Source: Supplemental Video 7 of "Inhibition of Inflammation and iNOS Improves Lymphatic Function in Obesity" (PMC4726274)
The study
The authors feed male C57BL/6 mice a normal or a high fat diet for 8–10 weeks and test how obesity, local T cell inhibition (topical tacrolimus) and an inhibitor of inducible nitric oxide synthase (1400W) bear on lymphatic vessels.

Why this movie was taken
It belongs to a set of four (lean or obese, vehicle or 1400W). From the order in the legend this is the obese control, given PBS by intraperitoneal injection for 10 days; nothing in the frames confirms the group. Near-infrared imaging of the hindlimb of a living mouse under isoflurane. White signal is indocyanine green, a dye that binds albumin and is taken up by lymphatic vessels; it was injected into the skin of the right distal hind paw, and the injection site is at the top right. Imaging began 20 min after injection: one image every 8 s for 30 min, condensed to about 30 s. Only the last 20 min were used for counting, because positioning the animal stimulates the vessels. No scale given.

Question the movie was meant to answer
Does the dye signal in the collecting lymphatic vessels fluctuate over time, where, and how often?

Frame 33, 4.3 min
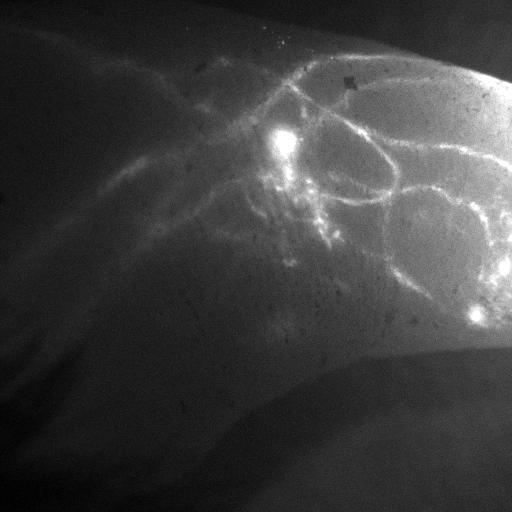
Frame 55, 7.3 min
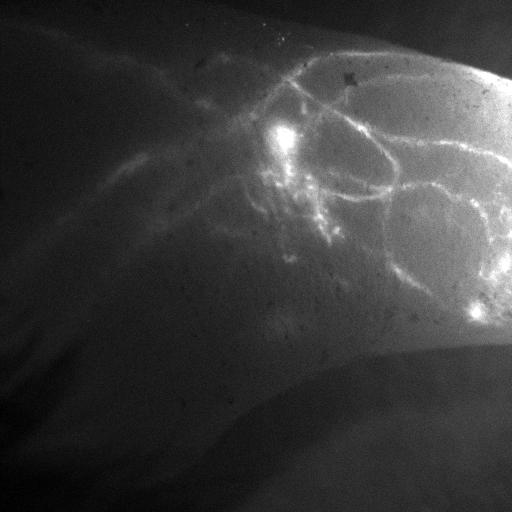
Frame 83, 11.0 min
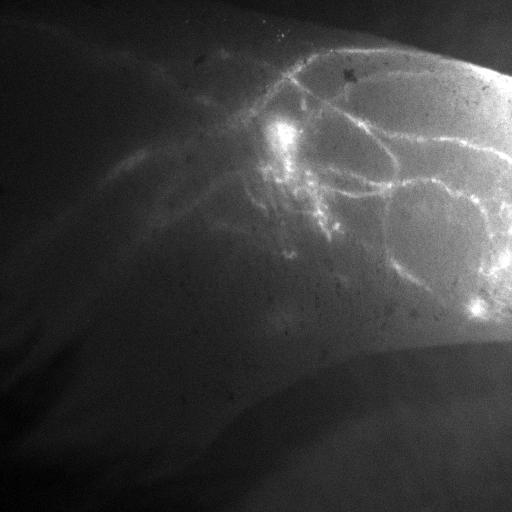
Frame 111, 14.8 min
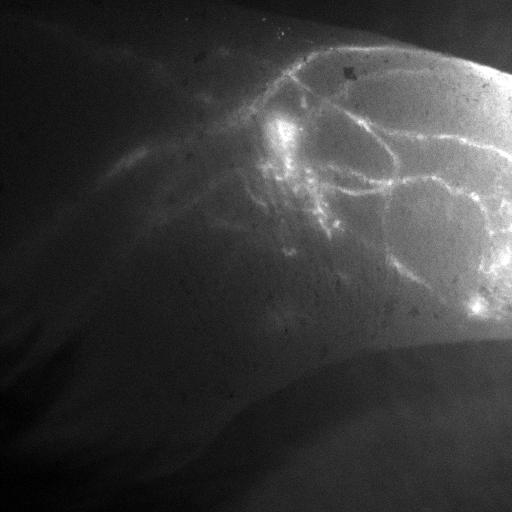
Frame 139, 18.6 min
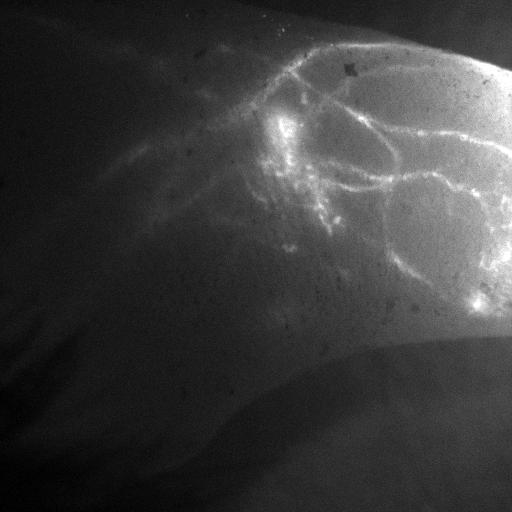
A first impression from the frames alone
Rhythmic pumping passes from the paw-side vessels to the outflow collector. Frames: the lower branch and short vessel empty about every 0.7 min from 3.6 to 11.6 min, then the short vessel stays filled and the branch shows only scattered strokes. The collector toward the body starts at 8.9 min and continues to the end at about half that pace. The active site therefore moves downstream, with an overlap. Inference: falling paw-side load, rising downstream filling, or a back-pressure or flow-dependent relaxation signal could shift the dominant pacemaker. Changing temperature or anaesthesia might act on the two sites differently, but a simple global effect would not stop one while starting the other.

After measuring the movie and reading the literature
Leg lymph vessels pump at different times
In one mouse leg, a short lymph vessel near the paw emptied quickly for eight minutes and then stopped while a vessel nearer the body started a slower beat, but other paw-side vessels kept pumping or passing dye and none of five other movies showed the same order, so a hand-over between the two is not supported.

Collecting lymphatics are chains of small pumps that can each beat alone. The first reader saw pumping pass from paw-side vessels to the outflow collector. Two traces behave as described; the hand-over does not hold for the network.

What cannot be tested comes first. No pressure, flow, temperature or positioning record exists, so no cause is shown, and the full pattern is in one animal.

The short paw-side vessel empties 12 times between 3.6 and 11.6 min, every 0.70 min, and then 0 times to 28 min. The collector toward the body strokes 0 times before 8.9 min and 13 times after, about every 1.55 min. Background lacks these dips. Half-size synthetic strokes would have been found in both silent periods; quarter-size ones mostly not.

Other vessels break the pattern. A second body-side vessel begins at 5.7 min, although smaller earlier strokes could be missed there. Paw vessels stroke until 15 min, and dye pulses continue in neighbouring vessels to about 22 min. The collector is locked in time to none of six sites, by a test that finds all seven visibly linked pairs. Strong locking is unlikely; half-locking could be missed. My first locking test failed its own controls and is withdrawn.

Some results point the other way. Short-vessel emptying is followed by brightening of the lower vessel (p=0.024), and the second collector may be weakly tied to a paw vessel (p=0.034 uncorrected). Brightness falls in the lower branch and paw vessel during the fast phase, as falling load would predict; the short vessel and collector change the opposite way to the proposal.

None of five other movies repeats the order. Three show parts of it, and in V3 two vessels start stroking at about the same time late on, which suggests a shared signal there. Across those movies 3 of 10 tested pairs lock.

The best account (about 60%) is several partly linked groups with their own active periods over a fading early transient. The authors drop the first 10 min because positioning stimulates vessels, and rat-tail imaging shows an early active period in one of two parallel vessels. Early flow inhibition of the collector is a fair rival.

The paper plots one trace per group and one rate per animal. After 10 min this leg gives 0.67 strokes/min in the collector and 0.11 in the short vessel. Faster imaging of every visible vessel, with positioning times and a repeat injection, would test this.

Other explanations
1. Active site truly moves downstream (first reader): about 10%. For: stop and start are both real and overlap; paw-side brightness does fall during the fast phase in the lower branch (125, 119, 114) and paw vessel (199, 186, 179), which fits falling load. Against: second body-side vessel starts early, paw vessels go on to 15 min, pulses to 22 min, 0 of 6 locked, 0 of 5 movies repeat. It is not shown that the short vessel feeds this collector. The short vessel itself rises from 129 to 138 after stopping and the collector falls 86, 76, 65 across its start, against rising downstream filling; brightness is not pressure.
2. Early flow or pressure inhibits the collector and releases it as flow falls: about 18%. For: collector brightest and silent early; late starts in V1 and V3 after or during dimming; flow inhibition is known. Against: V5, V6 and V8 pump from the start; no flow data.
3. Short-vessel strokes persist but are small or fall between frames: about 8%. For: dips last 1.4 frames, quarter-size recall 45%; pulses still leave the lower vessel after 11.6 min although its early pulses followed short-vessel strokes. Against: 12 large dips then 0.
4. Unequal effect of anaesthesia or temperature: about 3%, not testable.
5. Motion or illumination: about 1%. Background lacks matching dips.

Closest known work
Nearest: PMC3744037 (opened passages), rat tail ICG: two parallel vessels differ, and packet frequency and velocity are higher just after arrival than at steady state in the dominant vessel only. Same: early transient and unequal vessels. Left as new: in a mouse leg, one segment stopping and another starting minutes apart within one record; one animal.
PMC7763507 (opened): review; imposed flow lowers contraction frequency by region. Possible cause of an early silent collector; differs in controlled flow.
PMC7600536 (opened): downstream pressure recruits pacemaking sites in single popliteal vessels; differs in scale and imposed pressure.
PMC5147819 (opened): model of noise-triggered lymphangions with irregular intervals; assisting flow can inhibit contraction.
PMC3979858 (opened): high-fat-diet mice, slower hindlimb contractions without a definite pattern; no change of site over time.
PMC4785392 (opened): NIR contractility, 3 min records, too short for this.
PMC12148206 (abstract only): pressure and nitric oxide control pacemaking and direction.

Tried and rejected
The first event-locking test is withdrawn: it missed plainly synchronous pairs (p=0.144 and 0.112), so its negatives carry no weight. Replaced by signal correlation with positive controls and simulated power. An earlier correlation put the second collector's near part at r=0.29 with the collector, above a single-lag null; with the best-lag null it is r=0.21, p=0.10. The lower-vessel brightening before collector strokes in the event average is r=-0.29, p=0.20. Earlier figure of 0.05/min for the short vessel was wrong; it is 0.11/min. First detector set thresholds too high for V5 and V8, repeated in a check. Paw-side sharpness falls slowly by 19%, no step at 11.6 min. Of the searches, none returned a title or opening on a downstream move of pumping in vivo.

